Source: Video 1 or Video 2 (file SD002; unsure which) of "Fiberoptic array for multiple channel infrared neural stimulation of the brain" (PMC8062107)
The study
The authors build a rapidly switched array of optical fibers that delivers brief infrared laser pulses to the brain surface at several sites, and test it in anaesthetised monkeys with intrinsic optical signal imaging.

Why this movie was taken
It is part of the "moving spot" test in rhesus macaque visual cortex (areas V1 and V2). A linear array of nine adjacent 200 µm fibers (240 µm between centres) rests on a quartz coverslip over the cortex. The fibers are fired one after another along the array, with no pause between them, in trains of 250 ms (Video 1) or 500 ms (Video 2) per fiber. There is no dye or genetic label. The single grey panel shows the change in reflected red light (about 632 nm) from a pre-stimulus frame; darker means less reflectance, taken as more metabolic activity. Images were acquired at 4 Hz; the field of view is 5 mm. The red number appears to be seconds from the start of imaging.

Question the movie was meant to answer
Does cortical reflectance change during sequential stimulation, and if so where, when and for how long?

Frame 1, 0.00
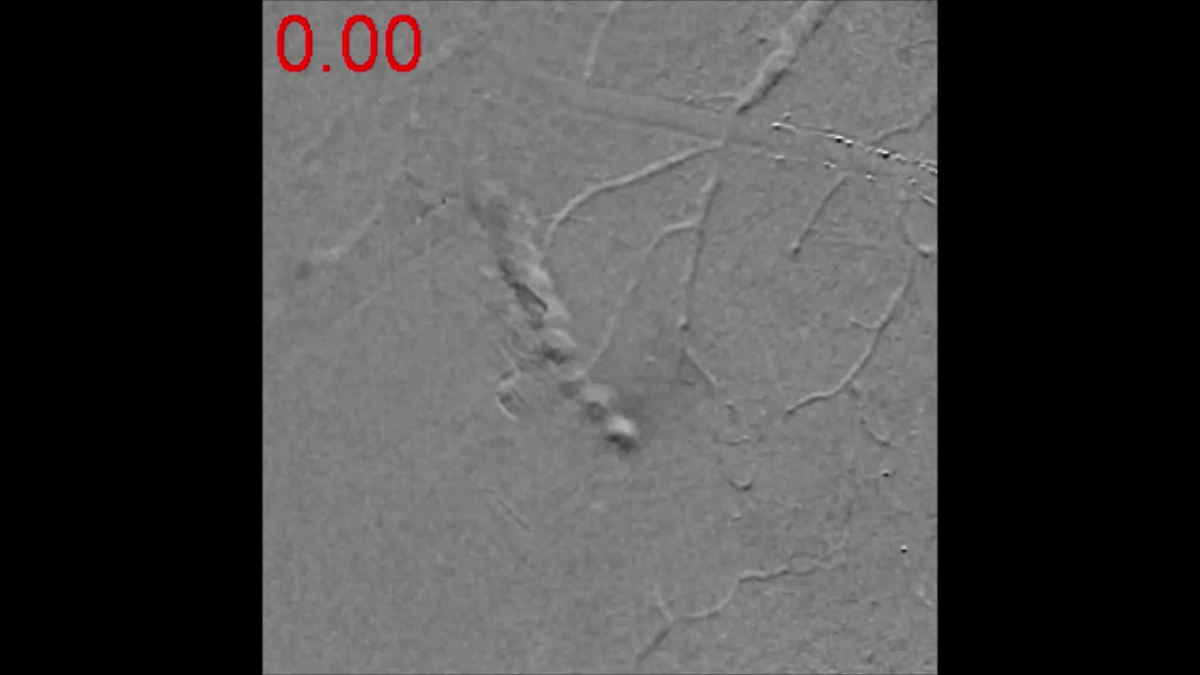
The system is the superficial visual cortex of an anaesthetised macaque: neurons and glia fed by capillaries, under branching pial arteries and veins. When neurons fire, restoring their ion gradients consumes oxygen. Local deoxyhaemoglobin rises and absorbs more red light, so the tissue darkens; over the next seconds, arterioles normally dilate and bring in oxygenated blood. The infrared pulses add a thermal input: water in the tissue absorbs the light, and the brief warming is thought to depolarise membranes by changing their capacitance, perhaps aided by heat-sensitive channels. The experiment asks whether activating neighbouring sites in turn makes a haemoglobin response that follows the firing fiber, or one that spreads and outlasts it.

At clock zero most of the cortex sits near its reference reflectance, an even grey without a broad active domain. Pial vessels carry paired light and dark edges, which suggests slight brain movement or changed vessel calibre since the reference frame. A chain of light-dark patches about 2 mm long matches the array's span, so it probably marks the fiber tips shifting against the tissue. The faint darkening beside its lower end could be early or residual oxygen use, but one frame cannot separate that from shadow or motion.

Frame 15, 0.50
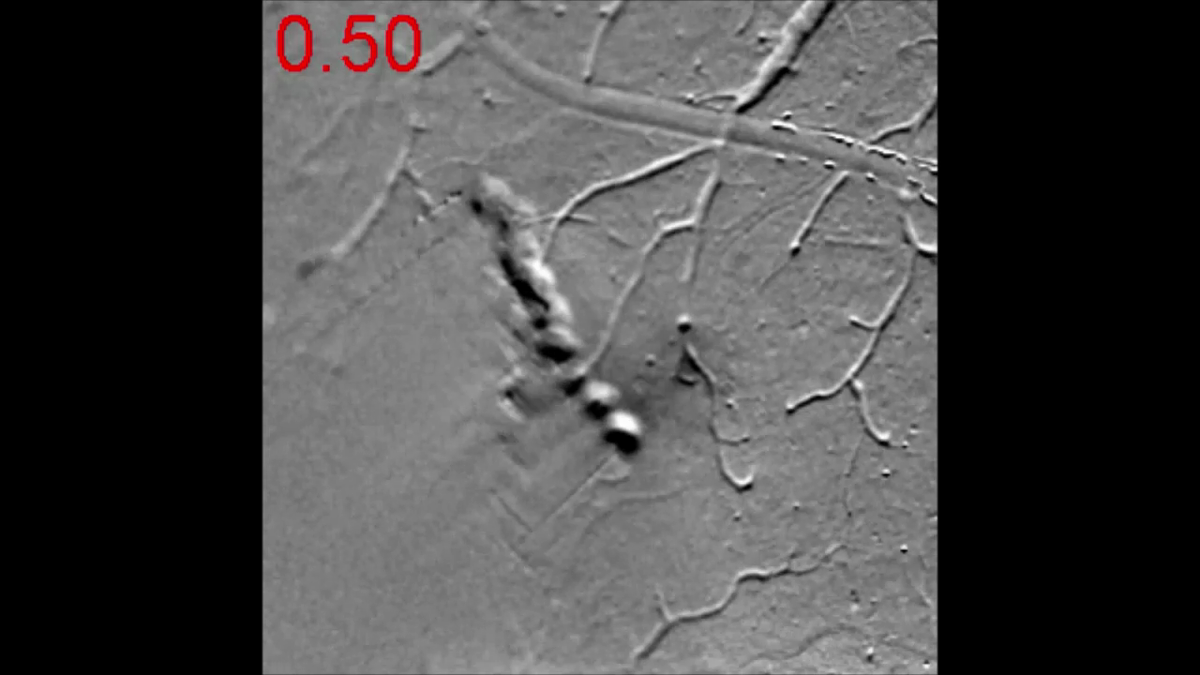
Over this half second the brain probably moves as a whole, most likely with the pulse or breathing. Pial vessels across the field, even far from the array, gain stronger paired light and dark edges together, mostly by 0.25 and slightly more by 0.50. The fiber chain sharpens in step, so its strong contrast is poor evidence of neural activation, and the earlier idea that the tips shift against the tissue is only one option: array and cortex may shift together relative to the camera.

The large pial vessel darkens along its length between lighter borders, which simple sliding would not readily produce; its blood content or calibre may also have changed.

Beside the array's lower end, the cortex darkens modestly toward a small branching vessel, as a soft patch without a matching light side. Rising deoxyhaemoglobin around active neurons could do this, but the patch was already faintly present at clock zero, and shadow remains possible. No active spot yet travels along the array.

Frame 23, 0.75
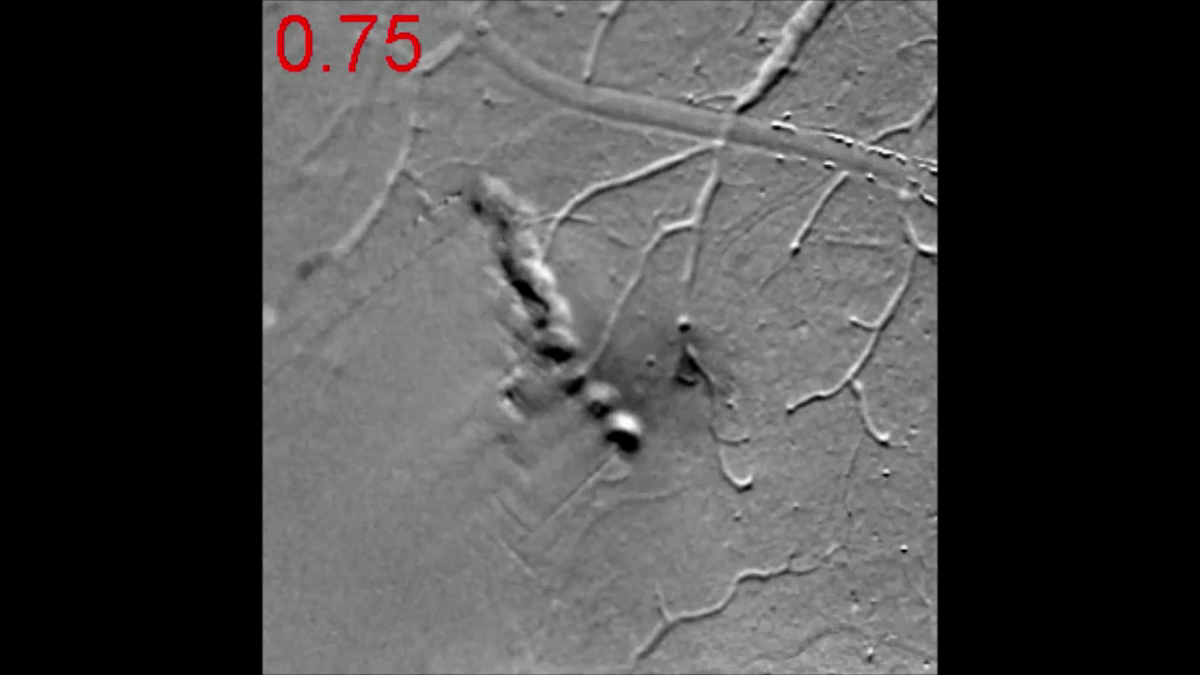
The cortex beside the array's lower end is now probably using oxygen faster than blood flow replaces it. The soft patch deepens and spreads to about 1 mm across, from the lower fibers to the small branching vessel, while pial vessels elsewhere keep nearly the same edges. A local change against a steady background argues against whole-brain motion and makes a fixed shadow less likely.

The small vessel's fork darkens too, and its descending branch loses some of its light edge. If it is a venule, it may be carrying deoxyhaemoglobin away from active tissue; greater blood volume would look similar. Onset within a few hundred milliseconds is known for intrinsic signals elsewhere, though direct warming could contribute near the fibers.

The second-lowest fiber site also loses brightness, as expected if the darkening reaches beneath it. The upper array stays nearly unchanged, so the response is confined to one end, without yet showing travel. The fibers obscure the other side, so its one-sidedness may not be real.

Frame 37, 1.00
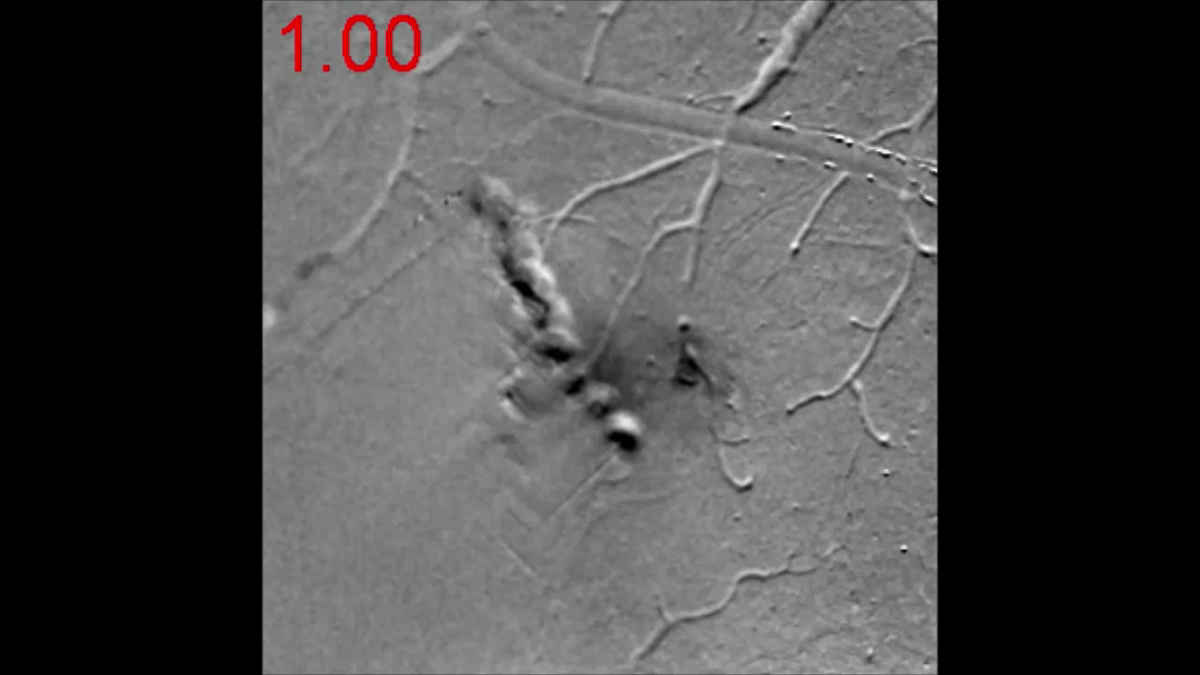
The cortex beside the lower array is probably drawing down oxygen further, most strongly now in tissue against about the second and third fibers from the lower end. There the patch deepens to its darkest yet, and its soft edge reaches a little farther up the array, while the area toward the small forked vessel stays dark.

A focus that has moved up from the end fibers would fit sequential firing, with each site's deoxyhaemoglobin outlasting its pulse train. The same picture could come from one growing response, because nothing behind it has clearly recovered and the stimulus onset is not marked. Heat from the fibers should fall off within a few hundred micrometres, so it could add to the dark focus but poorly explains the whole millimetre-wide patch.

The pial branch running to this focus loses light contrast at its array end, perhaps through more deoxygenated blood in or beneath it. Vessel edges on the array's other side also shift slightly, so some brain motion persists, but it would not produce this one-signed darkening.

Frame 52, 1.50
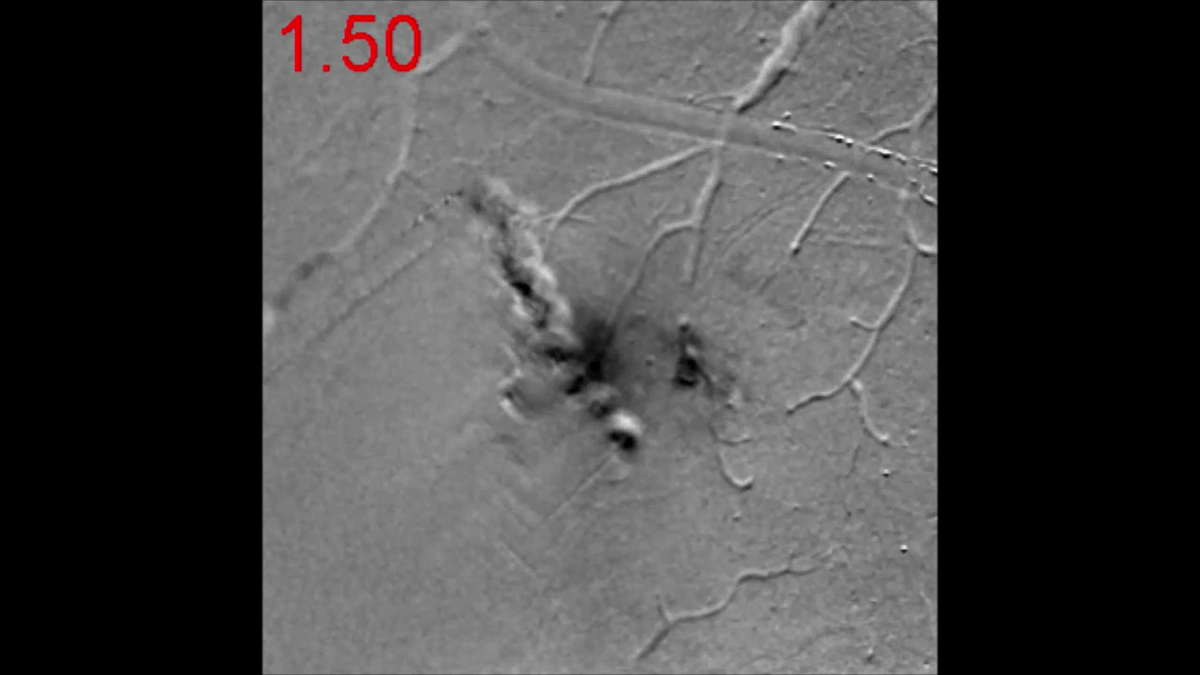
The cortex beside the lower fibers is probably entering a steeper phase of oxygen extraction, and the focus is moving up the array. The patch edges up the array slightly by 1.25, then by 1.50 a compact core darkens sharply against about the third and fourth fibers, with a soft fringe beside the next ones. The core moves only about one fiber spacing in half a second. That would suit 500 ms trains better than 250 ms, although haemoglobin's lag and the hidden tissue make this a weak guess.

The broader tissue toward the forked vessel stays dark without deepening as much, which favours newly recruited cortex over uniform growth of one patch. Deoxyhaemoglobin there has not visibly been washed out. The pial branch darkens where it meets the core, and the forked vessel darkens slightly, consistent with deoxygenated or greater blood volume. Such a tight core beside the fibers could also include direct heating of tissue or vessels.

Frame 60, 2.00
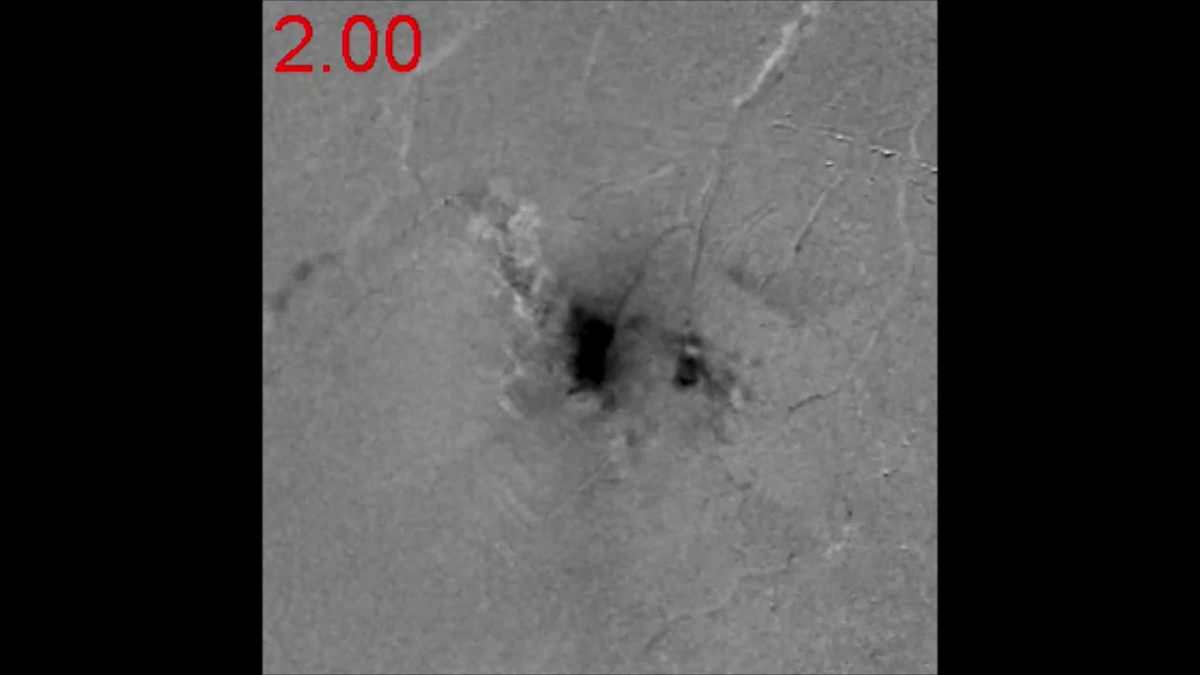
The cortex beside the lower-middle fibers is probably accumulating deoxyhaemoglobin or blood volume faster than it clears. The core turns almost black by 1.75 and by 2.00 spans about 0.5 mm along the array. Its upper edge advances toward the next fibers while its lower part stays dark, so each site's response apparently outlasts its own stimulation and merges with the next. A fainter halo spreads beyond the core's upper edge.

Meanwhile the brain seems to return toward its reference position: pial edges and fiber contrast fade across the field, first by 1.75 and further by 2.00. The core strengthens as they fade, so motion cannot explain it. The forked vessel also stays dark, and the pial branch now meets the core as a dark line, consistent with local blood changes.

The large pial vessel's darkening vanishes with its edges, so my suggestion of a blood change there is weakened; motion or pulse fits better. The core's sharp border leaves room for direct heating of blood or vessels, and its near-black level may hide further increase.

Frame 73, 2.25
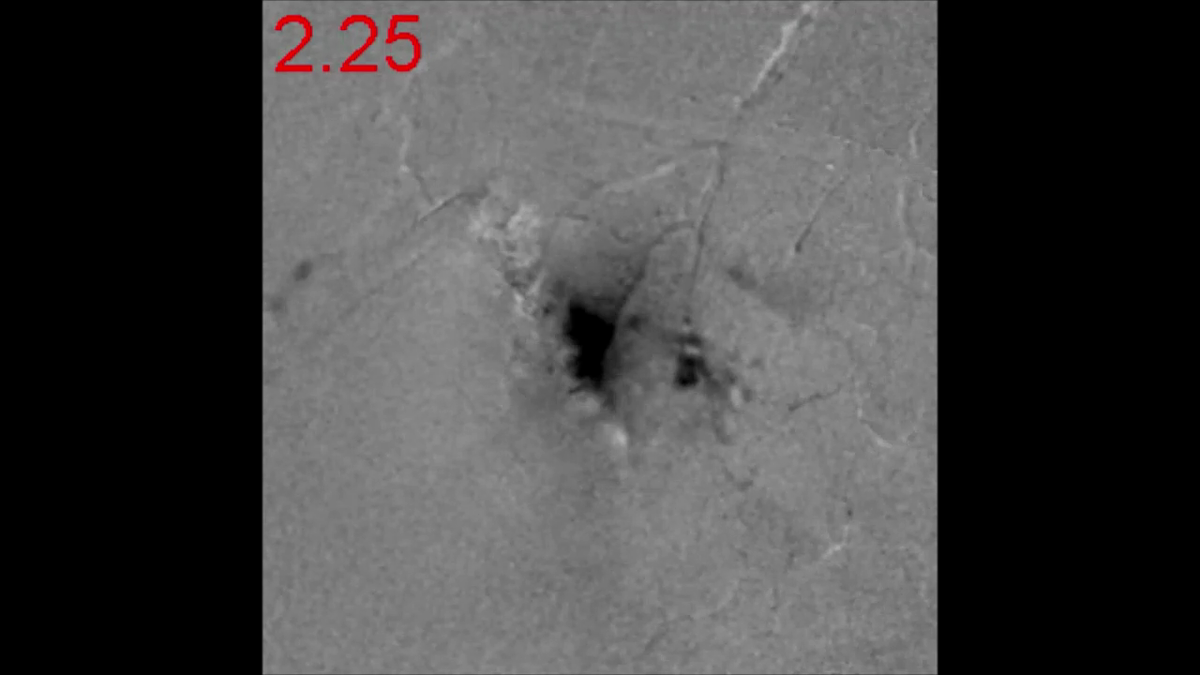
The cortex beside the middle fibers is probably still accumulating deoxyhaemoglobin, with the newest recruitment toward the upper array. The black core's upper end broadens and advances roughly 0.1 mm, and the halo ahead of it deepens. That pace again suits 500 ms trains better than 250 ms, still only weakly. Behind it, the core's lower end narrows and tissue toward the forked vessel looks slightly paler, perhaps as oxygenated blood begins to arrive at the earlier sites, although the fork itself remains dark.

The pial branch darkens from the core toward its junction with the longer vessel. If it is a venule, it could be draining deoxygenated blood from the active tissue; dilation or local heating could look similar, and flow direction cannot be seen.

The array's lowest site brightens abruptly. Vessel edges elsewhere also change, so a small shift of the brain against the fiber tip is likelier than sudden reoxygenation, and could account for part of the paling nearby.

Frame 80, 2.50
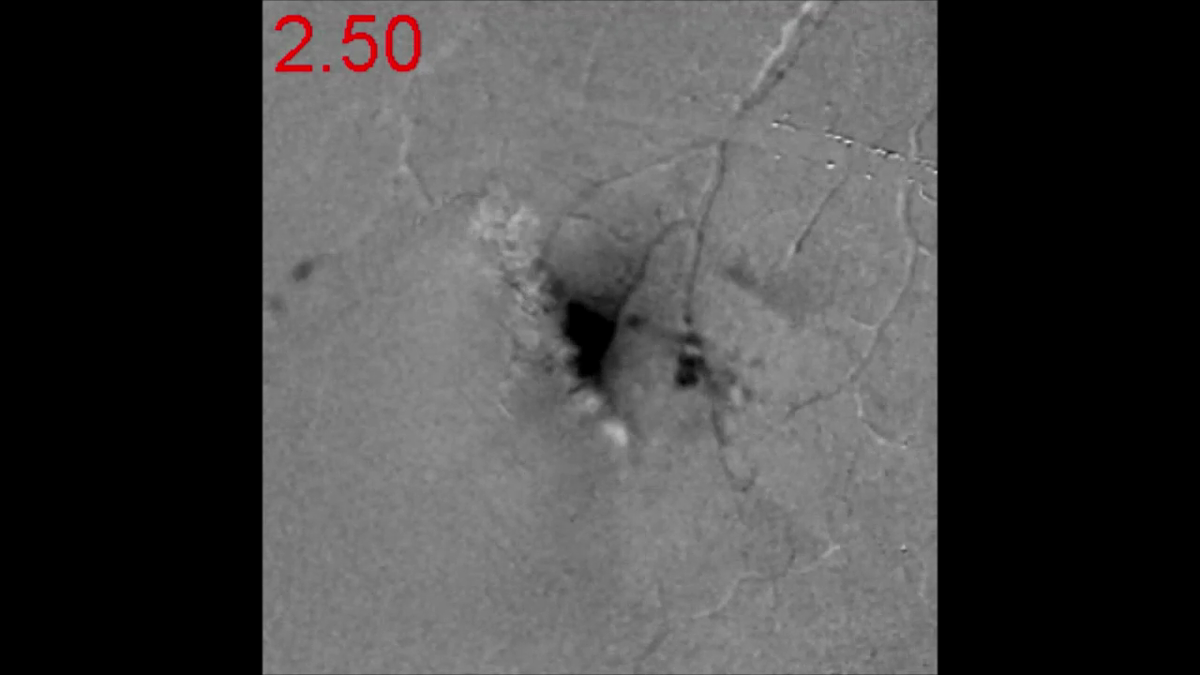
The cortex beside the upper-middle fibers is probably joining the response while the established core levels off. Deoxyhaemoglobin or blood volume appears to rise ahead of the core, where a dark fringe reaches roughly one fiber spacing farther up the array and the halo behind it deepens a little. The black core barely grows, its lower end drawing in slightly. That fits recruitment continuing up the array with slow recovery behind, though the core may be too dark to reveal further change.

The brain has probably shifted again, most likely with pulse or breathing. Pial vessels sharpen together across the field, including a long one far from the array that gains paired light and dark edges. The pial branch by the core behaves differently: it has darkened across its whole width since about 1.5, both while the distant vessels were fading and now as they sharpen. A sideways shift should give paired edges that roughly cancel, so a rising load of deoxygenated or extra blood fits this branch better, as expected if it drains the active tissue. The longer vessel it joins darkens only slightly, and motion could explain that part. The soft, one-signed halo is also hard to attribute to motion.

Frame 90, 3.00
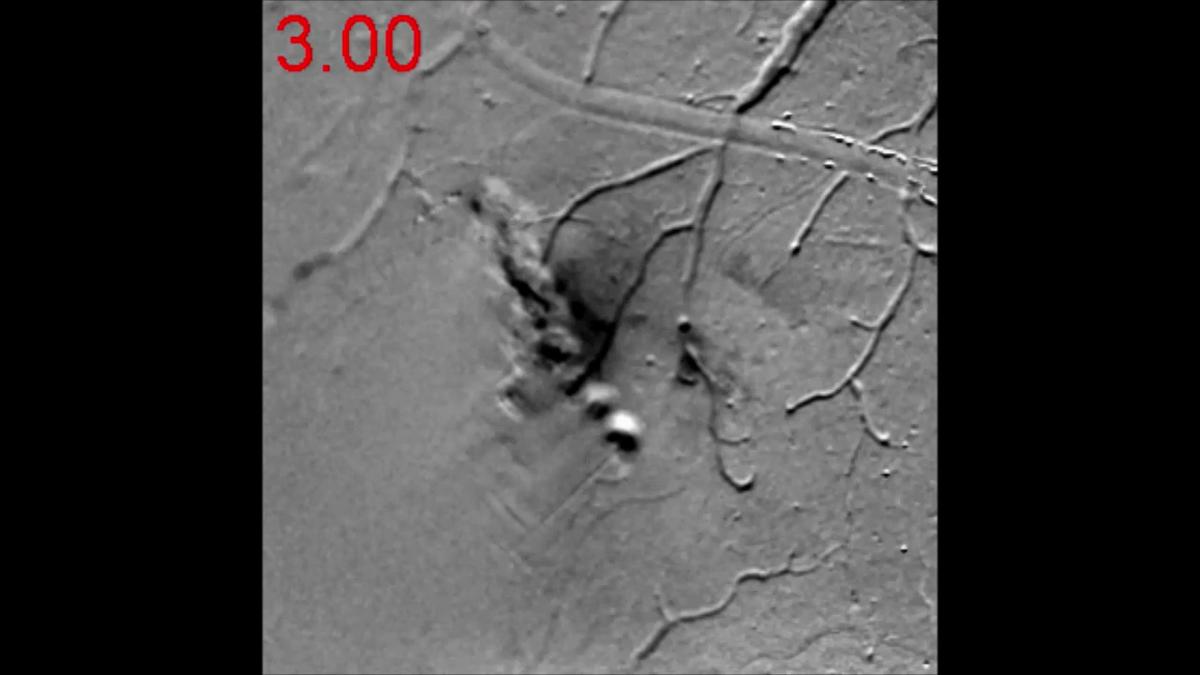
The cortex beside the lower-middle fibers probably begins to recover while recruitment continues up the array. Until 2.75 the core holds nearly steady. By 3.00 much of it lightens from black to dark grey, leaving a black strip by the fibers and along the lower pial branch. The core had reached the bottom of the display range, so a gradual recovery could emerge abruptly here. Ahead of it, the soft halo between the pial branches deepens slightly and tissue against the upper-middle fibers darkens more clearly, which suits continuing oxygen use at newly reached sites.

The brain and array also move abruptly, probably with breathing or the pulse: pial vessels across the field gain strong paired edges, straight outlines below the array appear, and the lower fiber tips split into light-dark pairs. The sharpened fiber edges could hide some of the core and exaggerate its paling. They are unlikely to be the whole cause, because in the companion movie of this field a similar movement at the same clock time barely changes this tissue. Heat dissipating near the tips or the first oxygenated blood could contribute. The dark spots at the forked vessel fade only slightly.

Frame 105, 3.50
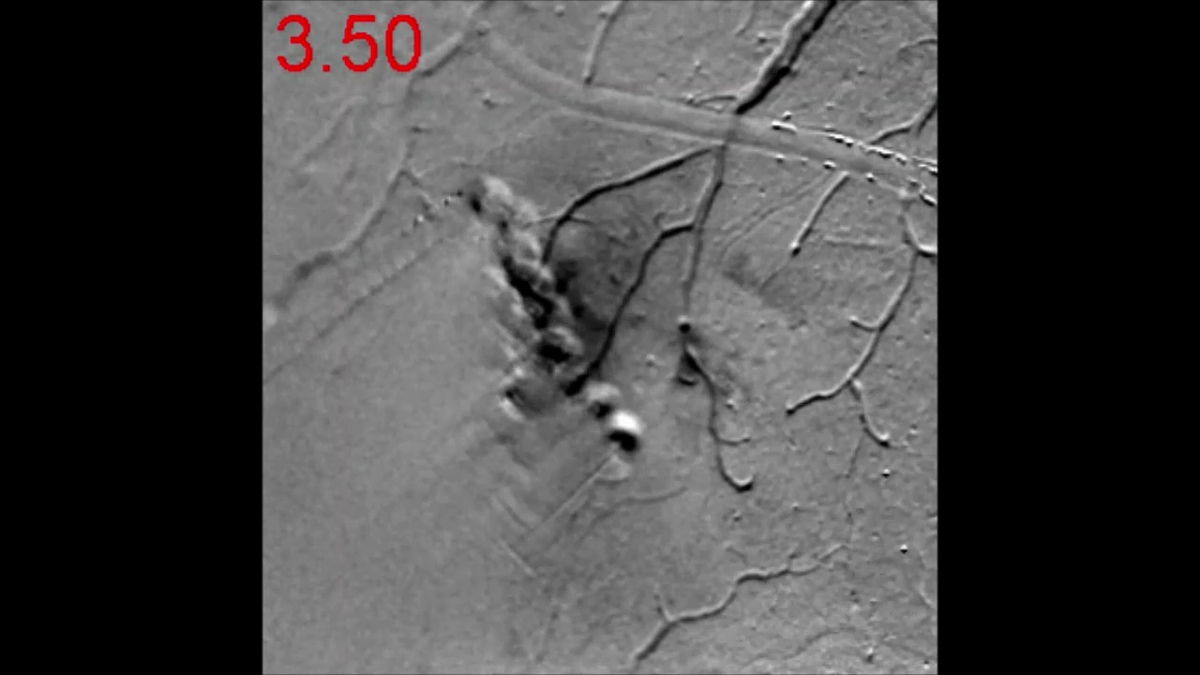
The cortex beside the lower-middle fibers continues to recover, while the response probably shifts toward the upper array. The remaining dark strip where the lower pial branch meets the fibers thins by 3.25 and is mostly grey by 3.50, and the dark triangle at the forked vessel pales slightly. Because pial vessels now hold almost the same edges, brain motion alone cannot explain this paling. It proceeds at a similar pace in both steps, as gradual washout by oxygenated blood would; lost heat could add to it beside the fibers, but not at the distant fork.

The soft halo between the pial branches persists and becomes more even toward its upper end, and the tissue in its corner against the upper-middle fibers darkens further in both steps. A faint darkening also strengthens beyond the upper pial branch, toward the large vessel, suggesting oxygen use near the upper fibers. Dark gaps among the upper-middle fibers enlarge too, but a new straight outline beside the array suggests that the fibers shifted, so the gaps themselves are weak evidence of activation.

